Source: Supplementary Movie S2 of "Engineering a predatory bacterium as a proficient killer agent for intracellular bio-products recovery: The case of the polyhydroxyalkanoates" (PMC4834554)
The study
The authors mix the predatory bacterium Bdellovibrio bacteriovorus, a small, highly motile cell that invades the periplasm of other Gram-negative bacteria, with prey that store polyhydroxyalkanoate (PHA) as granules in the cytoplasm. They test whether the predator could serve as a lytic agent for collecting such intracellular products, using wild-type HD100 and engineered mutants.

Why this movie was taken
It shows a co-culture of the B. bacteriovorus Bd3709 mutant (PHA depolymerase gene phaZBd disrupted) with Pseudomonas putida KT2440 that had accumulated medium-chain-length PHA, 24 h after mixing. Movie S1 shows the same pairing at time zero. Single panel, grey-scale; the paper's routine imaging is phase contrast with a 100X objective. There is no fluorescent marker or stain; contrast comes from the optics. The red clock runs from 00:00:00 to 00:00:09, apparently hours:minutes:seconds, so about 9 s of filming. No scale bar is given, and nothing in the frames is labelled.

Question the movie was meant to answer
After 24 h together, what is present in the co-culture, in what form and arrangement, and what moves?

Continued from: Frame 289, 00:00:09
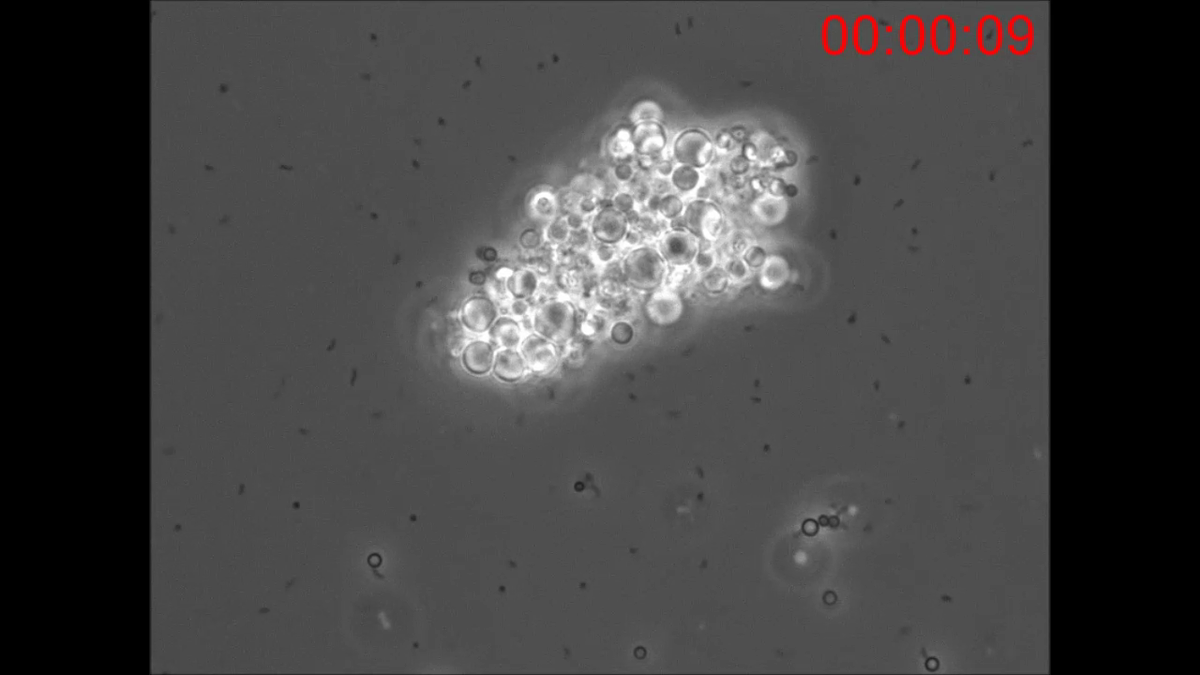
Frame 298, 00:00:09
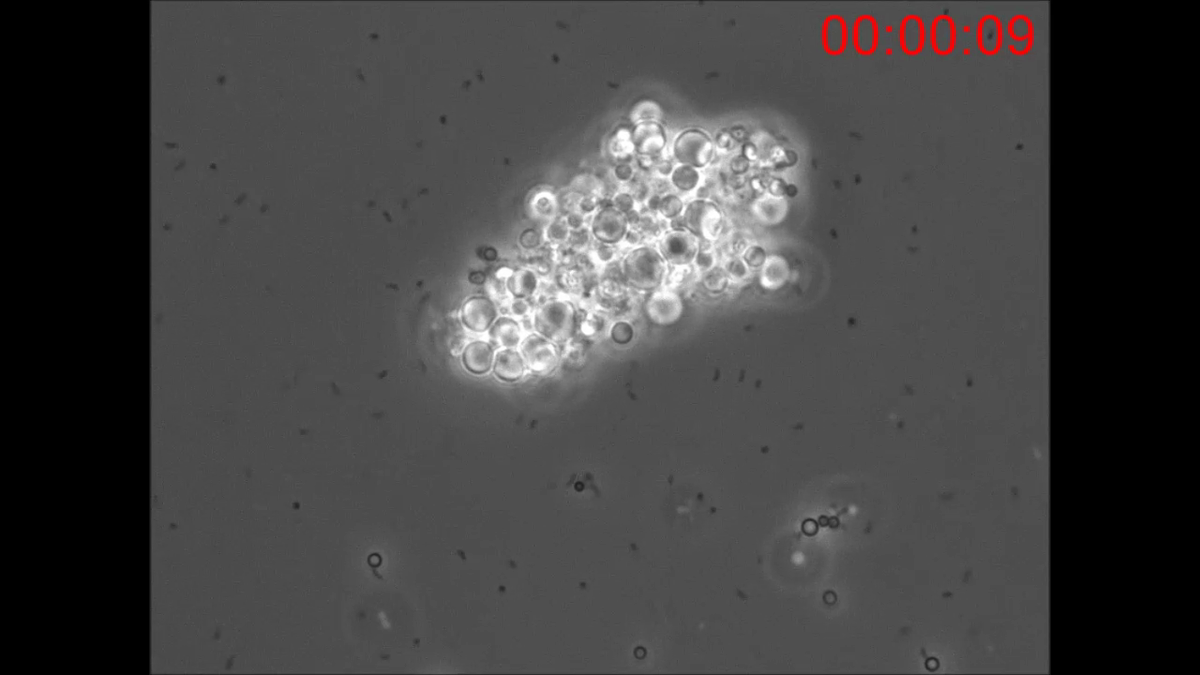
The predators keep searching at the end of the film, and the deposit around them stays whole, with no visible lysis or entry. Below the cluster, two elongated cells briefly meet in a V and are apart again a fraction of a second later, as independent swimmers crossing would be. This further weakens any reading of such pairs as dividing cells. Many compact cells keep their exact spacing to the rings, consistent with adhesion to the glass. The close pair between the cluster and the edge opens for a moment and closes again into one compact spot, still together.

The corner ring keeps its dark body to the last frame. The ring with the branched group gains a dark body on its opposite side, probably a passing swimmer, while the isolated ring keeps its docked cell in the same slant. These lasting contacts still show no entry.

The cluster's spheres keep every facet and neighbour, so the probable PHA remains a cohesive residue that swimming predators do not disturb.

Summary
Bdellovibrio normally invades the periplasm of its prey, digests the contents and lyses the shell, which can free stored polymer. This film appears to start after that work is finished: at 00:00:00 no intact prey rod is in focus, whereas granule-packed rods fill the time-zero film. One out-of-focus rod-shaped body could still be prey. Many small, probably attack-phase predators surround a cohesive cluster of refractile spheres, most likely released mcl-PHA held together with debris.

From 00:00:00 to 00:00:09 elongated cells keep changing place and heading in unrelated directions, the clearest at roughly 18 cell lengths per second, as flagellated swimmers would. Many compact cells hold position, probably stuck to the glass. Contacts with rings vary. An isolated ring is bare until just after 00:00:01, when a small cell arrives and docks by one end; it pivots for several seconds, then stays slanted to the end. Other cells attach end-on for a fraction of a second to about a second and leave, while the corner ring and the largest chain ring carry dark bodies throughout. An out-of-focus body drifts along the edge in one direction, slows, and leaves sideways around 00:00:05. The cluster's spheres never visibly merge, detach or shrink. No entry, lysis or division is seen.

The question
The movie answers the question partly. It shows clearly what form the material takes and what moves: a compact mass of spheres of very different sizes, a few isolated dark-rimmed rings, and many small cells, some swimming and some stationary. Comparing 00:00:00, 00:00:03, 00:00:05, 00:00:07 and 00:00:09 shows cells redistributing while the cluster and rings stay fixed, apart from slight shared shifts of the field. Identity is less certain. PHA is inferred from refractility and the known prey contents, the rings could be droplets or bdelloplasts, and some swimmers could be surviving prey. Nine seconds without a wild-type comparison cannot show whether losing PhaZBd preserved polymer.

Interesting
1. Large spheres stay pressed together, with flattened faces, without fusing (00:00:04 to 00:00:09). Granule proteins or debris may coat soft polymer and resist coalescence. Confidence is moderate, since overlap in depth could mimic facets. Nile red with labelled phasins, three-dimensional imaging and protease treatment would test this.

2. One ring gains a docked cell just after 00:00:01 and keeps it; its swinging nearly stops in the last three seconds. The same ring holds a second cell end-on for about a second around 00:00:05 and 00:00:06, then releases it. The sudden arrival and one-ended posture favour pole-bound predators over debris. Bdellovibrio's attachment is known to begin reversibly before invasion (PMC8289219), so the loss of swing could be a firmer hold, or simply contact with the glass. On a droplet this would be nonspecific adhesion; on a bdelloplast it might be an unproductive encounter. Confidence is moderate for a predator, low for what the ring is. Fluorescent predators, with membrane and polymer stains, filmed for an hour would identify both partners.

3. Many predators stay still beside swimmers: about a third of the starting places are occupied nearly throughout, while about two fifths empty almost at once. The still cells may be adhering to glass, starved or gliding too slowly to see. Adhesion is likely for some; their physiological state is unknown. Viability dyes, longer filming and non-stick coverslips would separate these.

